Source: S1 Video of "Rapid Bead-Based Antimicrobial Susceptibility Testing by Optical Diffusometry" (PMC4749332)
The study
The authors combine bead-based immunoassays with optical diffusometry (measuring the Brownian motion of particles in images) to follow the amount of a specific bacterium in a tiny liquid sample, and test whether this can be used for antibiotic susceptibility testing.

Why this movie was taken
It is part of the check of the immunoassay itself, before any antibiotic is used. Pseudomonas aeruginosa (ATCC 27853, a motile rod, 0.5–1 × 1.5–3 µm, 10^9 CFU/mL) was incubated for 1 h with 2-µm polystyrene particles (0.025%, 5.7 × 10^7 beads/mL) carrying anti-P. aeruginosa polyclonal antibody, then observed under an optical microscope. Single panel; the image looks like transmitted light with a blue background, and no colour is described as reporting a marker. The particles and bacteria are suspended in liquid, so objects may lie at different focal depths. Scale bar is labelled 100 pixel, with no conversion to µm given. Frame interval and total duration are not stated, and no clock is printed.

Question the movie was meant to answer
How do the bacteria and the antibody-coated particles behave relative to each other during the recording?

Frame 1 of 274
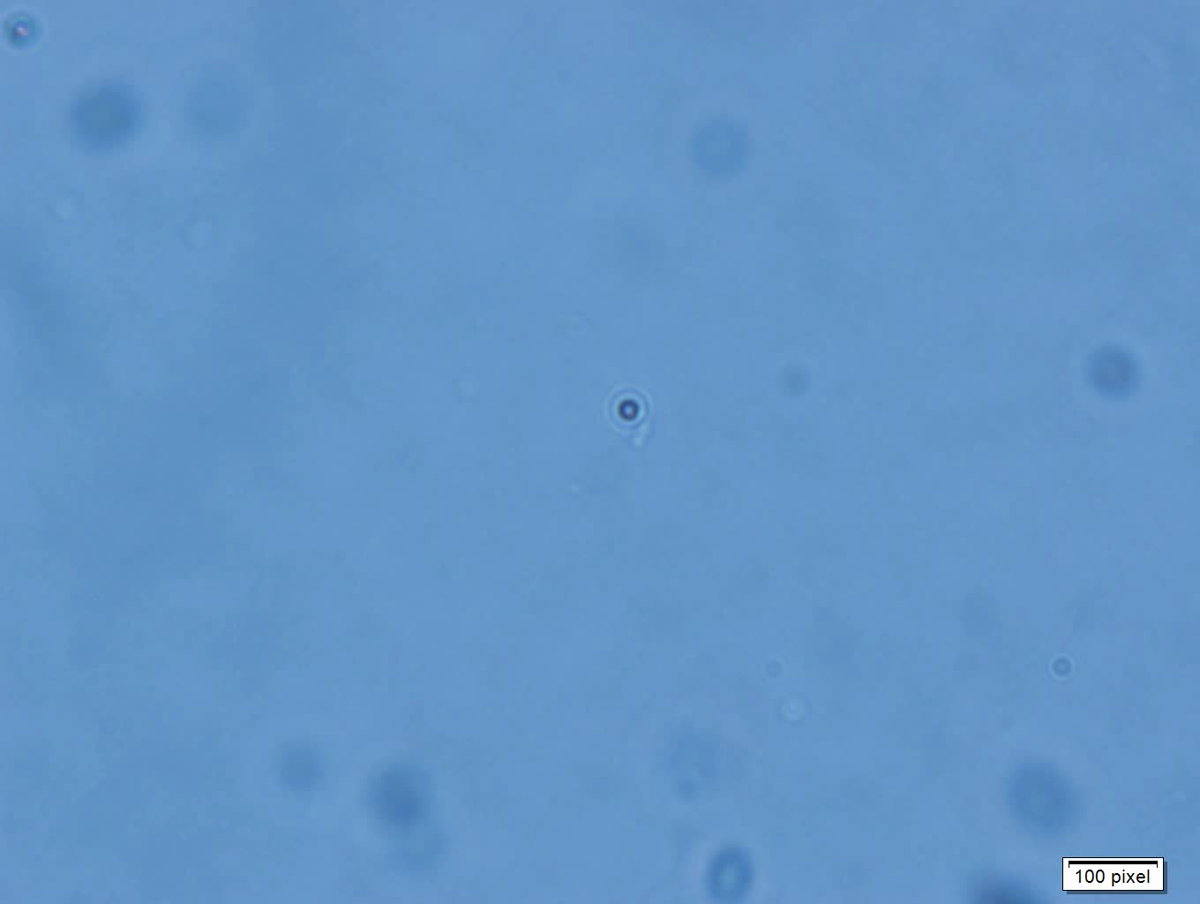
Polystyrene beads carrying polyclonal antibody share a drop of liquid with *Pseudomonas aeruginosa*, and each bead is a potential trap for the rods. The antibodies should grip antigens on the cell surface, and many weak bonds at one contact can hold a cell firmly. A free bead moves only because water molecules jostle it. A captured cell adds drag and should slow that diffusion, which is the quantity the assay reads. *P. aeruginosa* complicates this, because it is known to swim with a single polar flagellum: a tethered but living cell could also tug or turn its bead. The movie can test whether bacteria stay with a bead as it moves or merely pass by.

After an hour of mixing, at nominal concentrations of roughly 18 bacteria per bead, capture could already have happened. One bead lies in sharp focus, with a faint, slender body of about a bead's diameter in length against its edge, probably an attached rod. A single frame cannot separate binding from a chance encounter or overlap at another depth. The broad, soft discs are probably beads well above or below the focal plane, so their bacteria cannot be judged; the small faint spots may be free cells. Motility cannot be assessed yet.

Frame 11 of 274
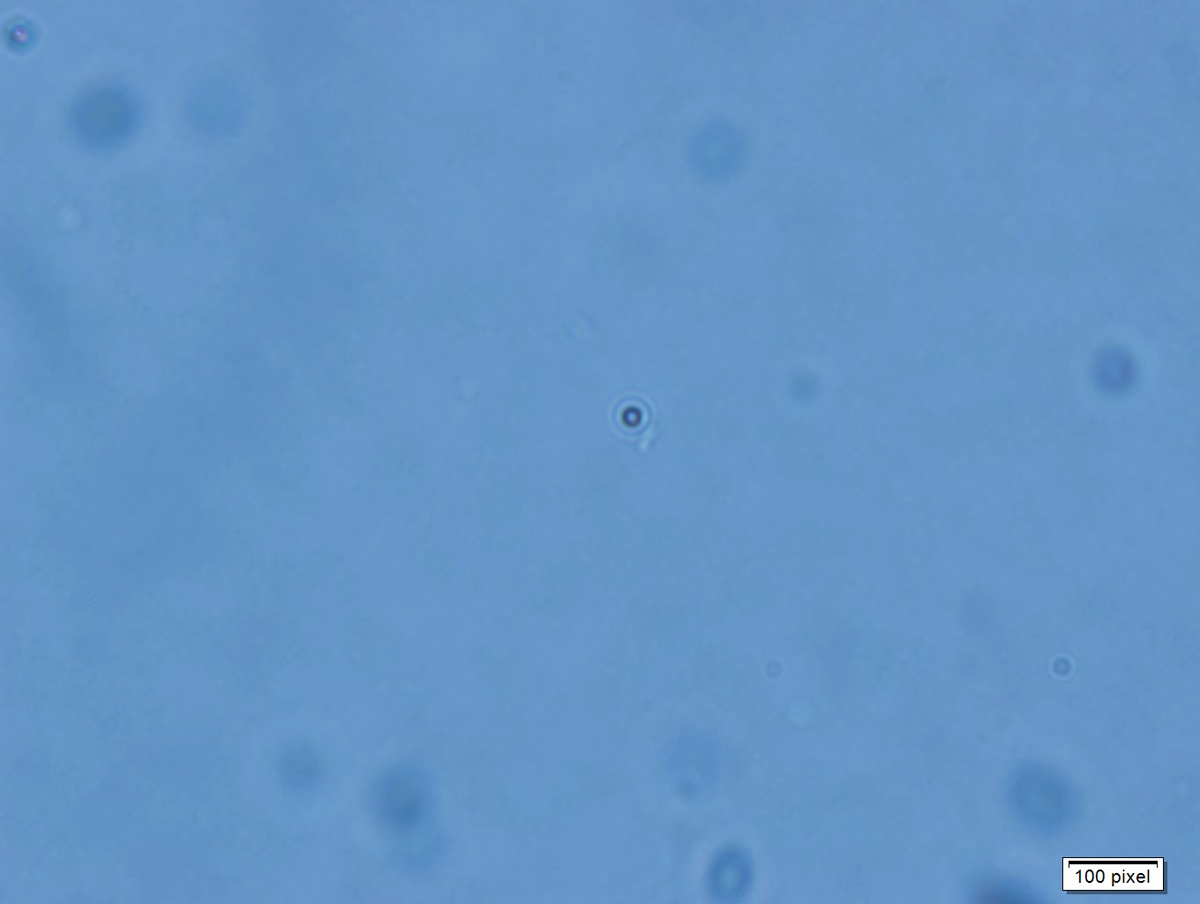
The in-focus bead and the slender body beside it move together, which supports antibody-mediated capture over a chance encounter. The bead shifts by less than half its diameter, and the probable rod stays on the same side at nearly the same spacing. The pair neither spins nor darts, so there is no sign that a flagellum is driving the bead.

Free cells in the same drop do swim. One faint rod runs almost straight to the lower edge, covering about 14 bead diameters, and another heads toward the upper out-of-focus bead. Each swimmer advances two or more bead diameters between successive images, while beads jitter by about a tenth, so diffusion cannot explain these runs. An unattached swimmer would have left the bead within an image or two.

Thermal jostling could account for the bead's small step. Several faint bodies shift a similar distance in roughly the same direction, so slow flow may contribute.

One correction: two small ringed spots and many of the soft discs hardly move, so these may be particles stuck to the glass or dirt in the optics, not suspended cells or beads.

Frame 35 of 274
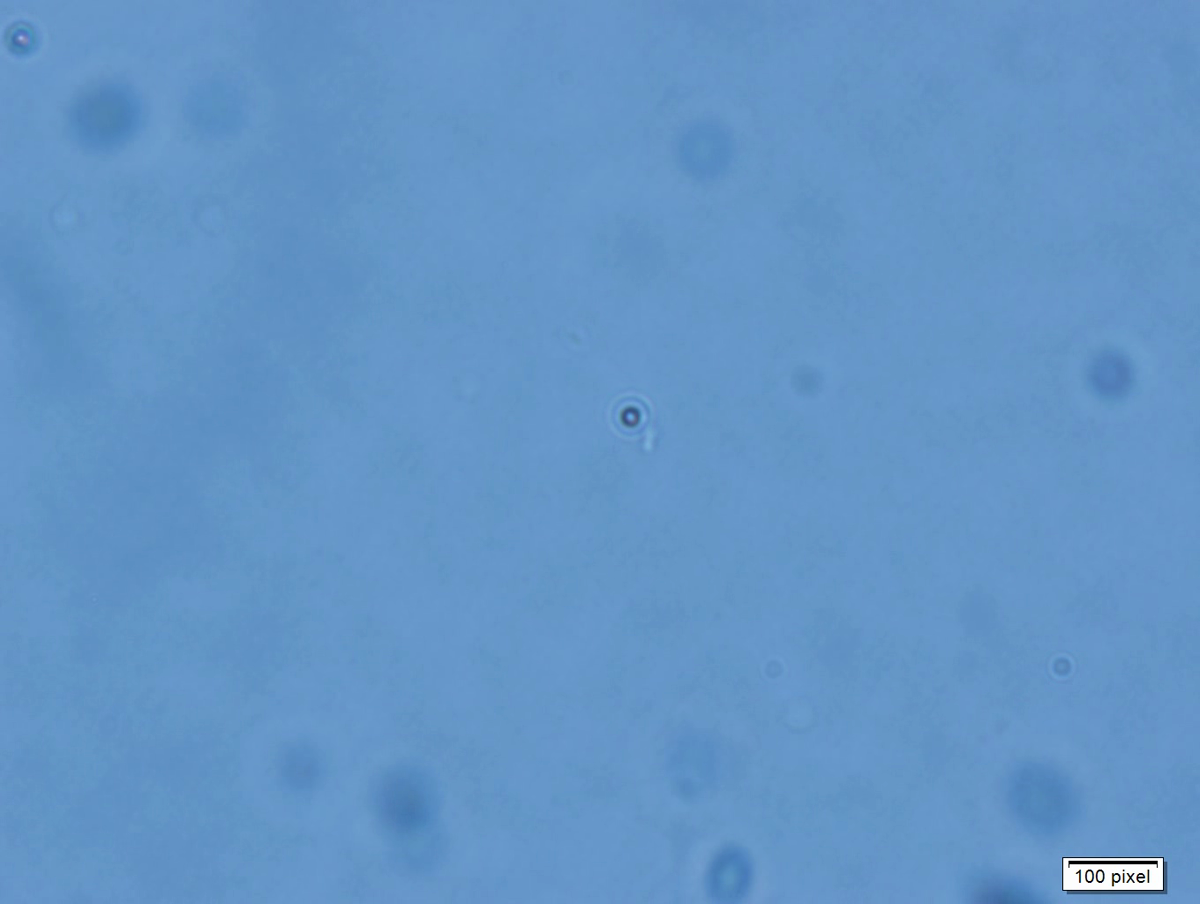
Motile cells cross the field while the captured rod stays with its bead. One faint rod swims up past the upper out-of-focus bead, stops near it within an image or so, then swims back down the other side toward the captured pair and fades from view. Reversing without tumbling is what a single polar flagellum does when its motor switches direction, and *P. aeruginosa* is known to run and reverse (PMC3909247). Two other cells run at similar speed, one toward the lower edge and one, sharply in focus for a few images, in the open liquid on the opposite side. None stays with a bead.

The probable rod keeps to the same side of its bead, and the pair makes almost no net progress. The rod rocks slightly; the antibodies may hold it near one end and let it swing, but thermal rotation of the whole complex would look the same, because a smooth bead shows no mark of its own turning.

One out-of-focus bead drifts sideways while others step differently, so steady shared flow explains less here than I suggested earlier.

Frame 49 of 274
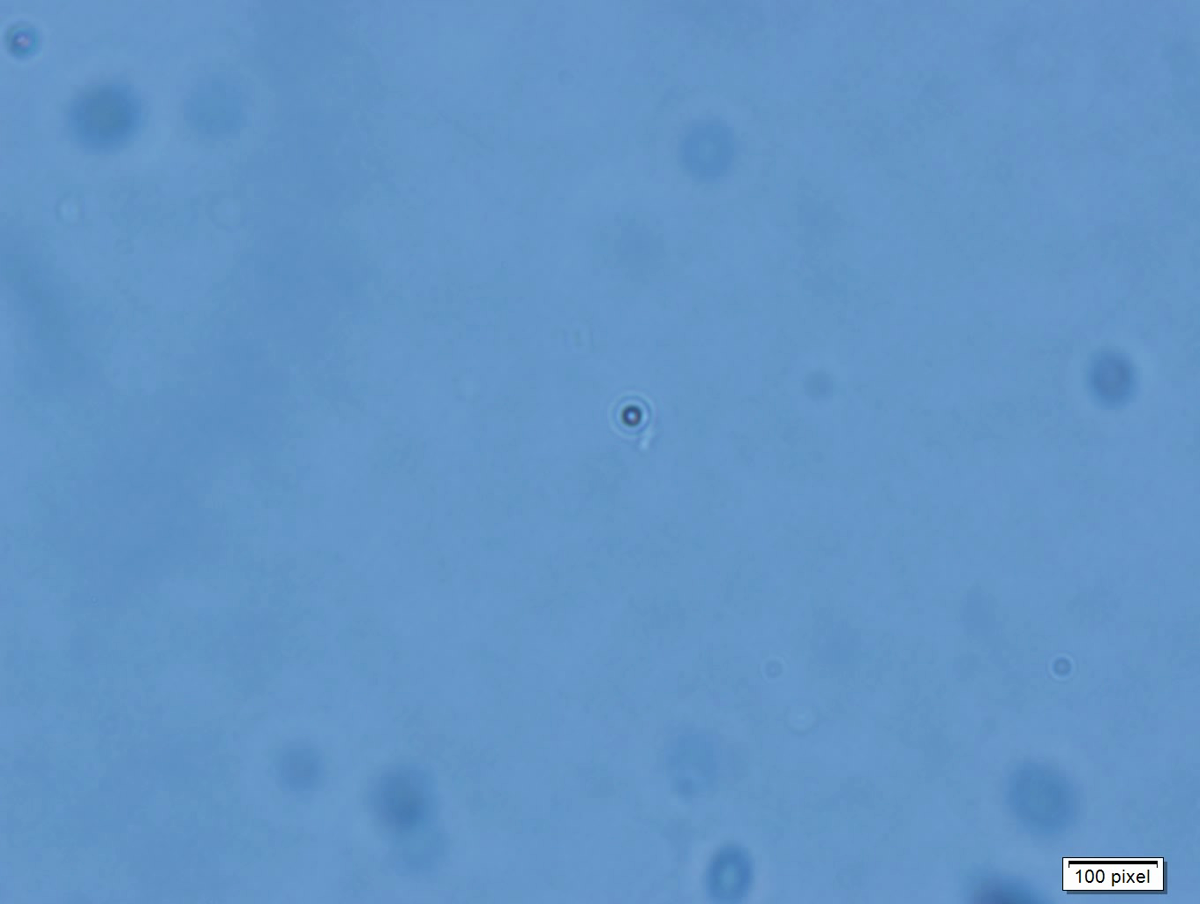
The antibody contact has held: the probable rod is still at the same side of its bead, and the pair shifts only slightly with almost no net displacement. The rod's tilt changes by only a few degrees, its outer end leaning back beneath the bead. Thermal rotation of bead and rod together is enough to explain this; a flexible contact or a weakly beating flagellum cannot be excluded, but nothing visible requires either.

The clearest travel is among the smaller bodies. A faint round one near the captured pair drifts about half a bead diameter away in small steps, and another pale spot farther off moves a similar distance the same way, while others barely move. Smaller particles diffuse faster, so free cells would be expected to outpace beads, but the shared direction leaves some local flow possible. No swimmer crosses clearly in this interval, unlike the previous one, so swimming cells are probably passing in and out of the thin focal layer. No new capture is visible.

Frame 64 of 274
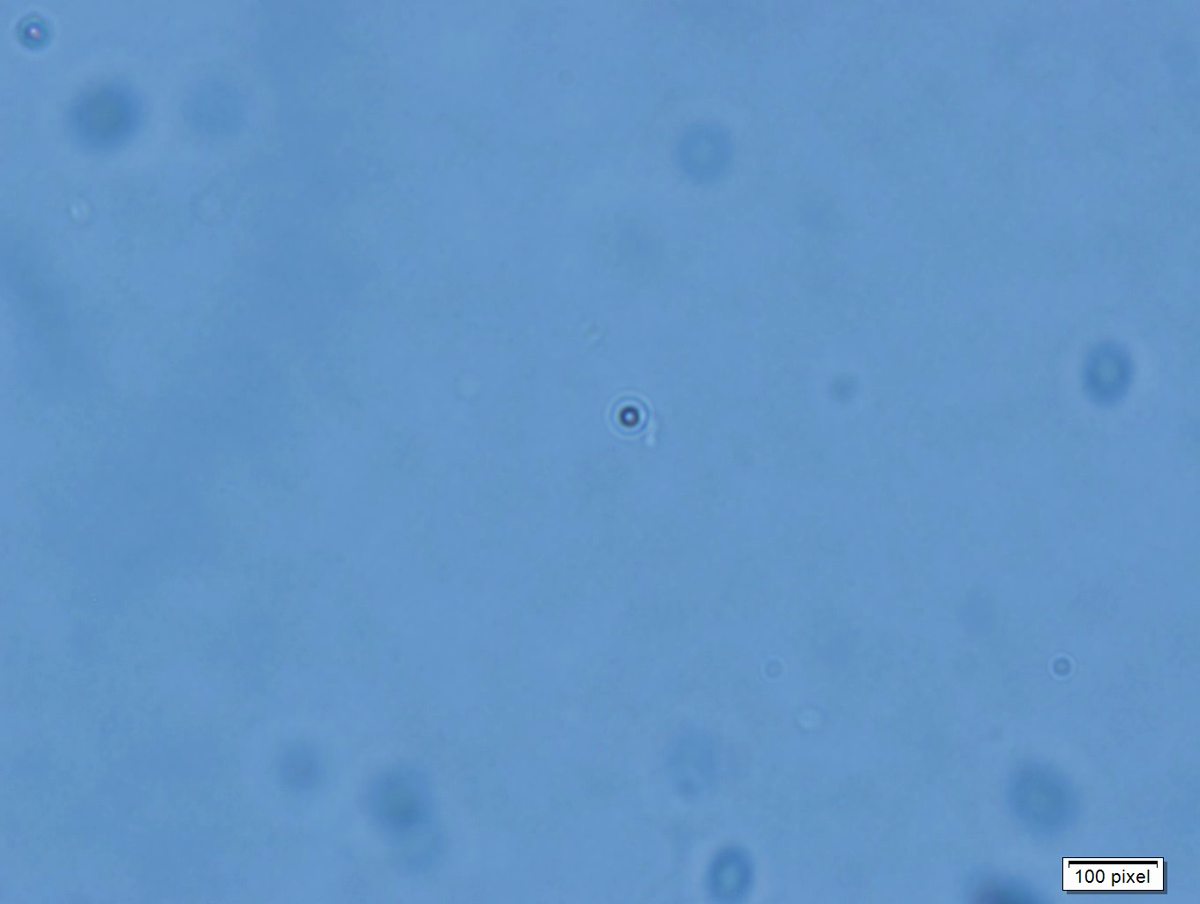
The captured pair is still together: the probable rod stays on the same side of its bead while swinging to a steeper angle, and the bead itself barely moves. As the rod steepens, it also moves round the bead's edge by about 30 degrees. A turn of bead and rod as one body would do this, so thermal rotation of the whole complex explains the swing without needing the cell to pivot on its antibody contact.

Diffusion also acts in depth. The out-of-focus bead on the far side of the field hardly shifts sideways, yet its dark disc gradually opens into a ring with a bright centre, so it has probably moved along the optical axis. Slow settling could contribute, since polystyrene is slightly denser than water.

Among the smaller bodies, a dark spot travels about a bead diameter in small steps, and a slender body near the pair, probably a free cell, drifts and turns without joining it. One compact body is sharp for a single image in the open liquid, perhaps a swimmer crossing the focal plane, but it leaves no track. No new capture is visible.

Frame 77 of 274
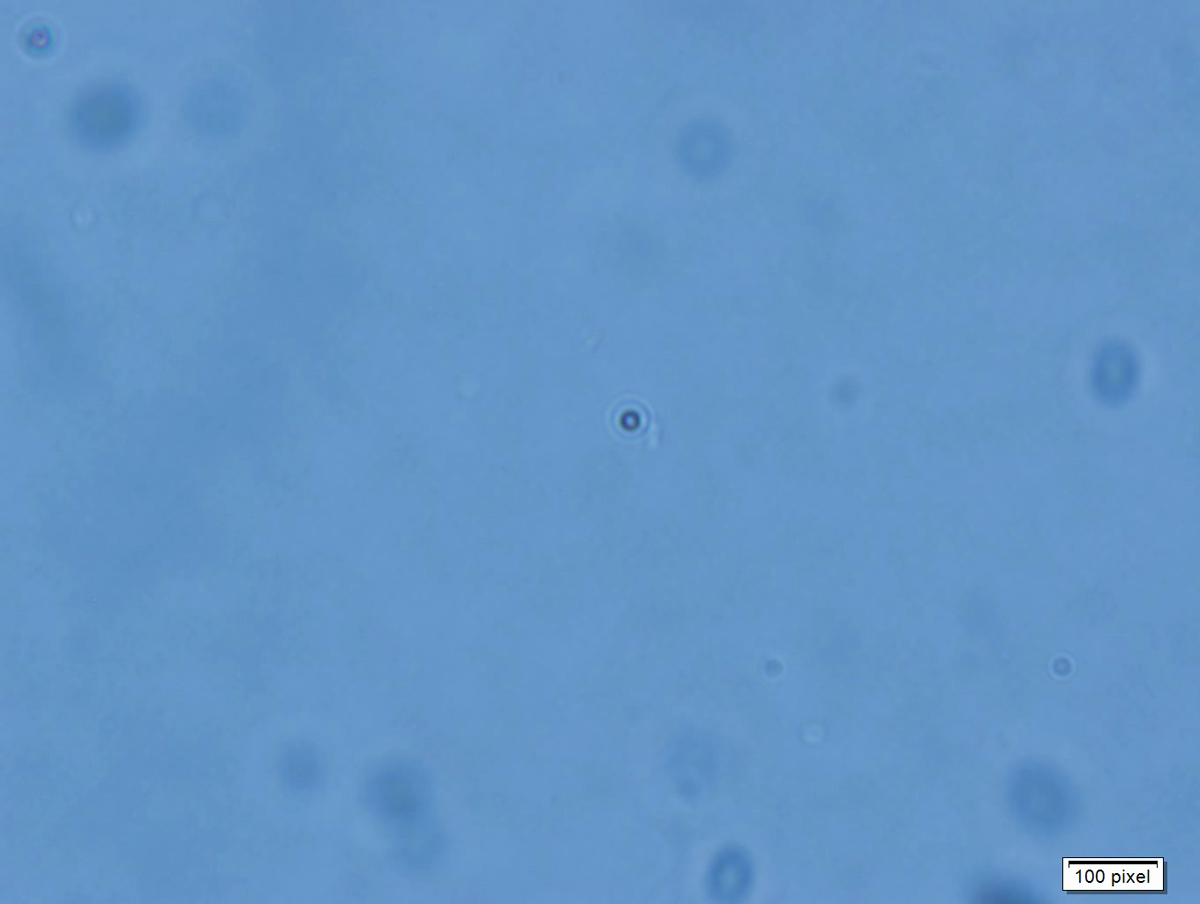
The captured pair remains intact while three other cells swim through the drop. The probable rod keeps its place against the bead as both shift by a small fraction of a bead diameter. The rod looks fainter, probably because the complex has turned and tipped it out of focus.

One swimmer heads for the near side edge, a second runs along the top of the field, and a third runs in to one of the immobile ringed spots, which then looks darker. That cell has stopped or slowed over the spot, perhaps at another depth, and this does not establish binding. The first covers just over one bead diameter per image and the others are faster in places, whereas the beads only jitter, so this is flagellar swimming.

The out-of-focus bead on the far side steps sideways by about a third of a bead diameter, and its bright centre partly closes again, which makes settling less likely. Several small bodies, the corner bead and the captured bead shift in roughly the same direction, so a weak local current may add to diffusion. No new capture on a bead is visible.

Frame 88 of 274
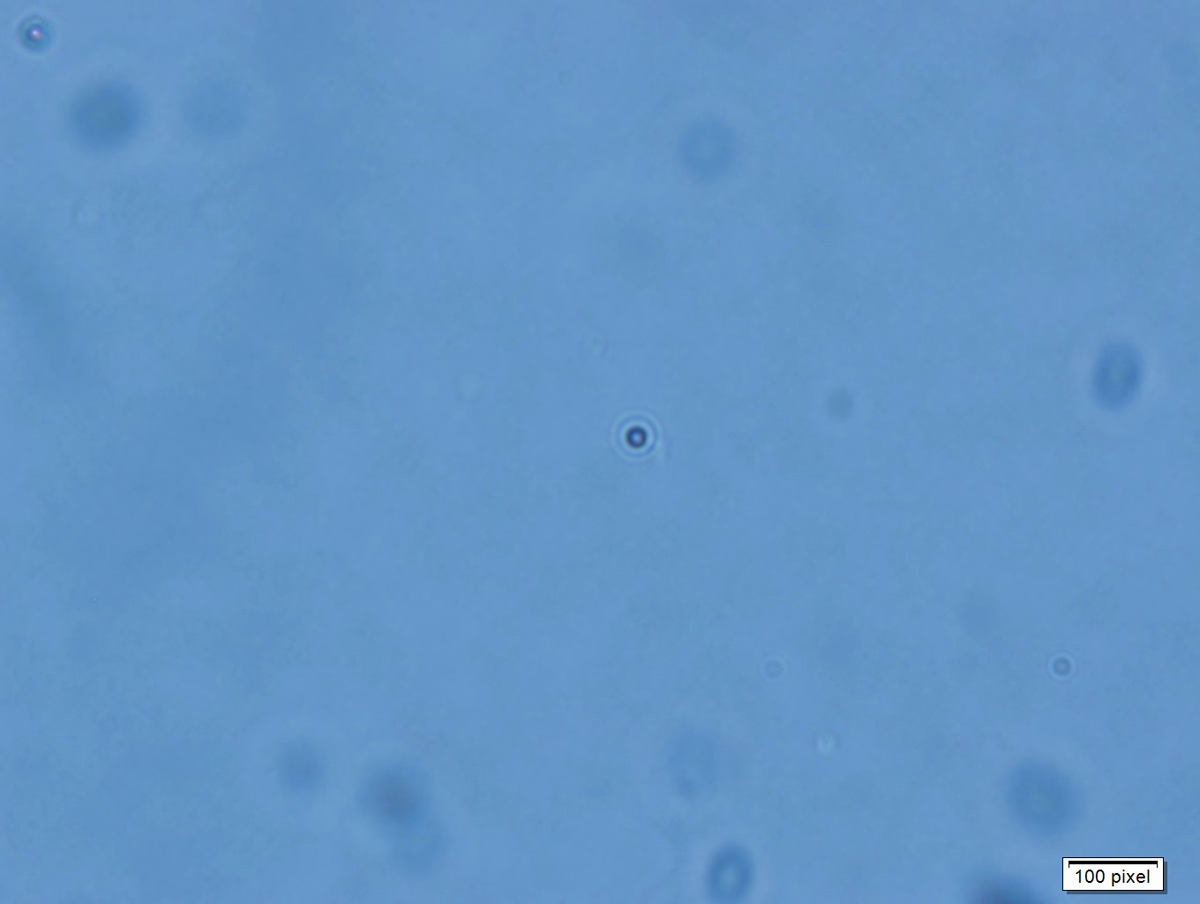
The captured pair travels together again, further supporting a lasting antibody bond. The bead covers most of its own diameter in steps that keep nearly the same direction and shrink toward the end, while the faint trace of the probable rod stays on the same side. The rod is now barely visible, and the bead's rings have widened, so the complex has probably shifted in depth, perhaps tipping the rod. Its fading is not evidence of release.

Swimming cells move far faster. One runs along the top of the field at about two bead diameters per image, opposite to the cell that used this path before, and another leaves toward the top edge. Neither stops at a bead.

The darkened ringed spot quickly turns pale as a body appears on the side from which the swimmer had arrived. The cell probably reversed and left, which favours passing over binding.

Two small pale bodies drift roughly with the pair, but the corner bead moves the opposite way, so the whole field is not being carried together. No new capture is visible.

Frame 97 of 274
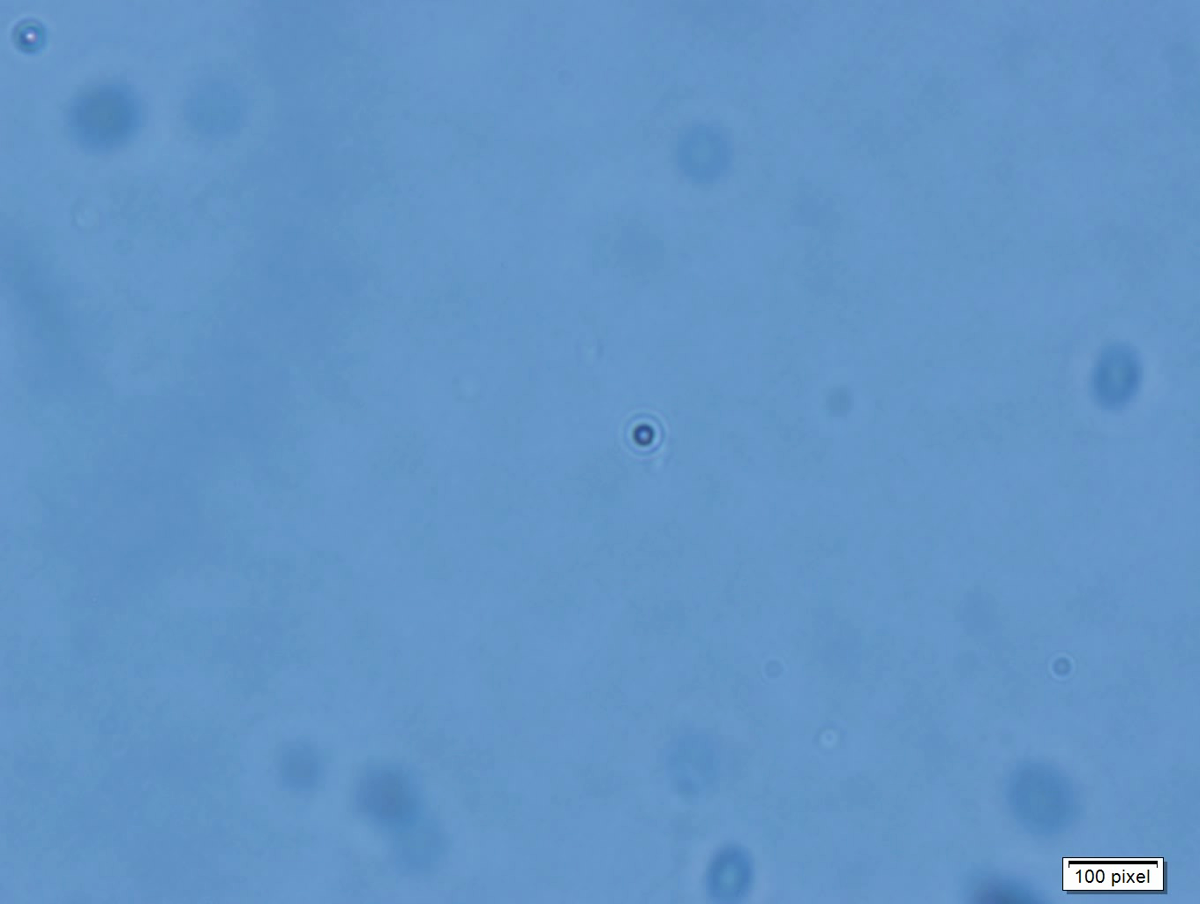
The probable rod is still held by its bead, its pale trace faint but on the same side, which supports the view that its earlier fading was a change of tilt or depth, not release. The bead hesitates, then moves about a third of its diameter with the rod alongside. Its bright centre also widens slightly, so the complex is probably still shifting in depth.

The shared current I suggested earlier explains little here: the corner bead and an out-of-focus bead above the pair step roughly opposite to it, while others barely move. Independent diffusion fits better.

A faint body near the pair, roundish before, now looks slender and upright. It may be a free cell turning from end-on to side-on by rotational diffusion, but it is still out of focus. It drifts only slightly, unlike the swimmers. Two of those leave past the top edge at the very start, and no other run crosses the focal layer before the interval ends. No new capture is visible.

